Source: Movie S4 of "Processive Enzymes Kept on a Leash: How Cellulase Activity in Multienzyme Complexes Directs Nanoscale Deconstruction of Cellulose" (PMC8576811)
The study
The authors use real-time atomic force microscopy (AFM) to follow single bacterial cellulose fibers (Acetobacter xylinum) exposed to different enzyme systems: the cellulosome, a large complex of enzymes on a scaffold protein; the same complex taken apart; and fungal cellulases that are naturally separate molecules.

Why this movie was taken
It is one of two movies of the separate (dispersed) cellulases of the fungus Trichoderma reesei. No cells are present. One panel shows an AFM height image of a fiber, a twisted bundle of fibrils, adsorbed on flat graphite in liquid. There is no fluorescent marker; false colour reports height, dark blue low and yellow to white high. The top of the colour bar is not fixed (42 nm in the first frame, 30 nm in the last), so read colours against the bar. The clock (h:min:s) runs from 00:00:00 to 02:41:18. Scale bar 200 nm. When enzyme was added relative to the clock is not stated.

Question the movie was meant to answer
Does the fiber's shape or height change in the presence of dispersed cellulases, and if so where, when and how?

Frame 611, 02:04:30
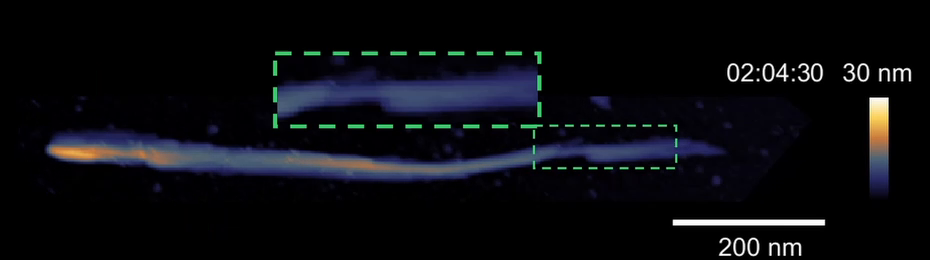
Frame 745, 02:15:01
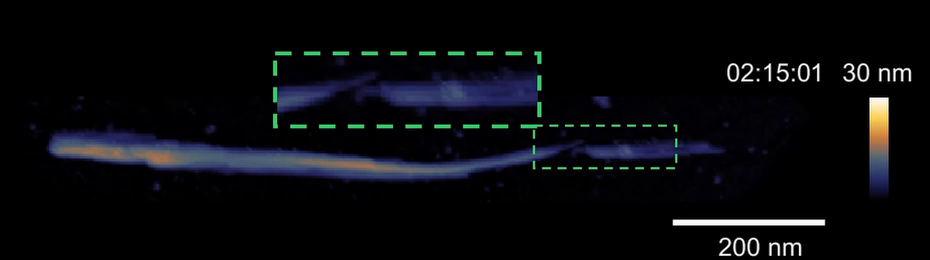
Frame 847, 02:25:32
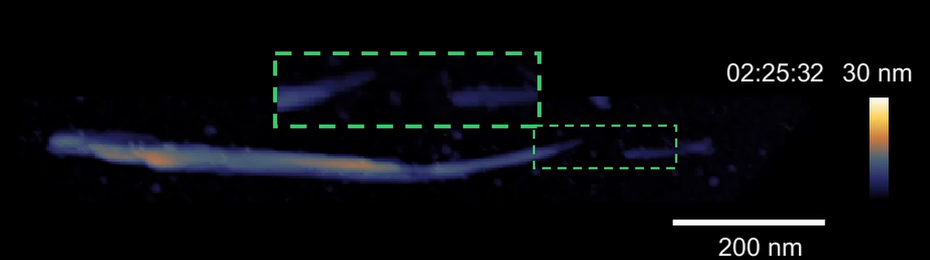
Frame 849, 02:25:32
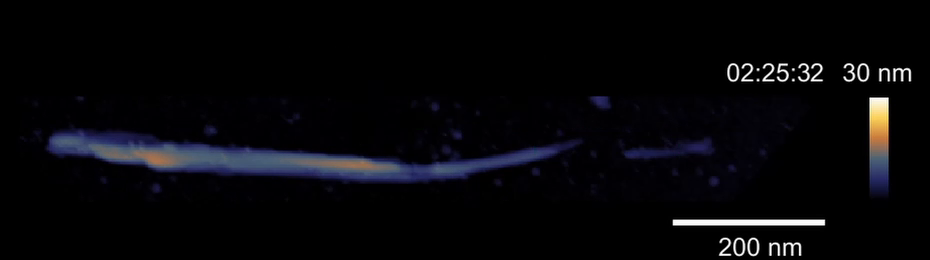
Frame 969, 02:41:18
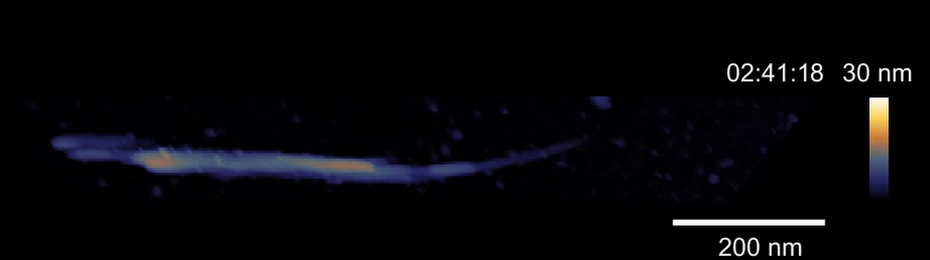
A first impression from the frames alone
Two thin neighbours made by one break meet opposite fates; one tip stays fixed for about 28 minutes. Seen: after the break, the tail-side segment recedes, breaks up and is gone by 02:36:03. The facing arm ends in a thin strand, only about 3-5 nm high in the notes, yet its tip stays in the same place within a few nanometres from 02:13:15 to 02:41:18 while upper layers are stripped behind it. Both share the same liquid, surface and scan, and both have a fresh end. This goes against the simple rule that few fibrils and a free end mean fast loss. Inference: the exposed ends may differ in chain polarity, crystal face or tightness of contact with graphite. If one enzyme type dominates, opposite ends of a parallel-chain bundle should behave differently.

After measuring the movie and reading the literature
The surviving cellulose tip predates the break
In this one break, a thin cellulose tip does stay put while the detached piece across the gap vanishes, but the tip's outline was already visible some 45 minutes before the gap opened and the surviving arm thins later too, so these are probably not a matched pair of fresh ends.

The claim is that one break made two similar thin ends, one eaten and one left standing. What could not be tested comes first: there is one break in one fiber, and nothing here varies polarity, graphite contact, probe force or enzyme.

The stationary tip is real. It stays within about 3 nm in 12 of 12 images from 2:16:46 to 2:36:03 and lies 5-8 nm outward in the last three, while the detached tail falls from 20,300 to 700 nm3 between 2:13 and 2:36.

The tip is probably not a fresh end. An edge at its position is present in 36 of 41 images from 1:24:10 on. When the tip's later shape is slid along the still intact fiber, it fits best at that place in 17 of 24 images, against about two expected by chance; seven miss, and the earlier edge lies 3-5 nm higher in the image. The gap opens at 2:08, some 16-24 nm behind the tip. I infer an older splayed end that was uncovered.

The fates are unequal early rather than opposite to the end. In the reader's favour, over about 20 min the tail's thick end recedes 79 nm and the arm's thick shoulder only 5 nm. Later the arm loses 69% of its volume, and it thins first 20-40 nm and more behind the shoulder, leaving an island that then goes. That resembles thinning from an interior site rather than erosion of the exposed end.

The tail's first large step, 37 nm, leaves its measured volume unchanged at most height cut-offs. A loose piece pushed by the probe would do this, but lumps of similar height were there before, so bound protein could mask a loss; the next steps are real losses of 27% and 39%, and unenzymed control fibers do not move under the probe. I treat displacement as possible only.

A long-lived thin end is not special to the arm: the tail's own outer end stayed within 13 nm for about 56 min. In S3 the detached side also disappears first, but the attached strand's tip steps back: one partial parallel in four movies opened.

The paper already says that accessible fibril ends are often not where loss begins and that fibrils differ in direction. Its S4 stills end before the gap, and Fig. S14 does not isolate the arm tip. What remains is a small, unreported, single-case detail. Following many gaps at two probe forces would test it.

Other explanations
(1) Chain polarity or one dominant exo-enzyme: ~0.15 as main cause. For: early asymmetry of the thick ends (79 vs 5 nm); the paper infers mixed fibril directions with one-way loss of each. Against: the thin tip is probably not a fresh cut end; the tail's outer end was also stable for ~56 min. Untested here.
(2) Crystal face or graphite contact protecting the low layer: ~0.35 as contributor (overlaps the best reading). For: ~3.5 nm plateau for over 20 min at x570. Against: the tail also had a 3-5 nm layer and it went in ~10 min. Contact not measured.
(3) Chance or timing: ~0.25. For: n = 1, and the tip region drops to ~2 nm in the last two images.
(4) Drift correction or display artefact: ~0.03. The debris spot is mostly within x 712-718 (outliers to 721); colour scale constant at 30 nm.
(5) Stiff resistant core: ~0.1; stiffness was not measured in this movie (related work).

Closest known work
Nearest opened: PMC8576811 (source). Same movie; already says accessible ends are often not where ablation begins and that fibrils differ in direction. Left as new: only that in one gap a thin end's outline stayed in place for ~70 min while the detached side vanished.
PMC13010264 (2026, passages opened): same substrate on graphite; cellulases peel, thin and shorten; partly degraded fibrils relatively stiffer; passages read have no comparison of two sides of one gap.
PMC5815216 (passages opened): LPMO with Cel7A splits ribbons to ~4 nm fibrils; no paired ends.
PMC8390518, PMC10877591: openings only; enzyme motion, not fiber ends.
No paired-end study in five searches, openly licensed papers only.

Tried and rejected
My first draft called the arm shoulder's later change a 104 nm retreat; the profiles show thinning from behind plus a late island, so it was withdrawn. At 6.5 nm the threshold position jumps earlier (549 to 488 px at 2:30:47), as expected for thinning. The draft also leaned on tail displacement; pre-existing lumps and later losses weaken it. Column maxima were contaminated by the green box and replaced by ridge-following with green pixels removed. Connected-component tip fails before 2:16 (output truncated). Landmark near x600 was clipped. S3 profiles failed and were truncated; the third is used. No rate was fitted to the tail.

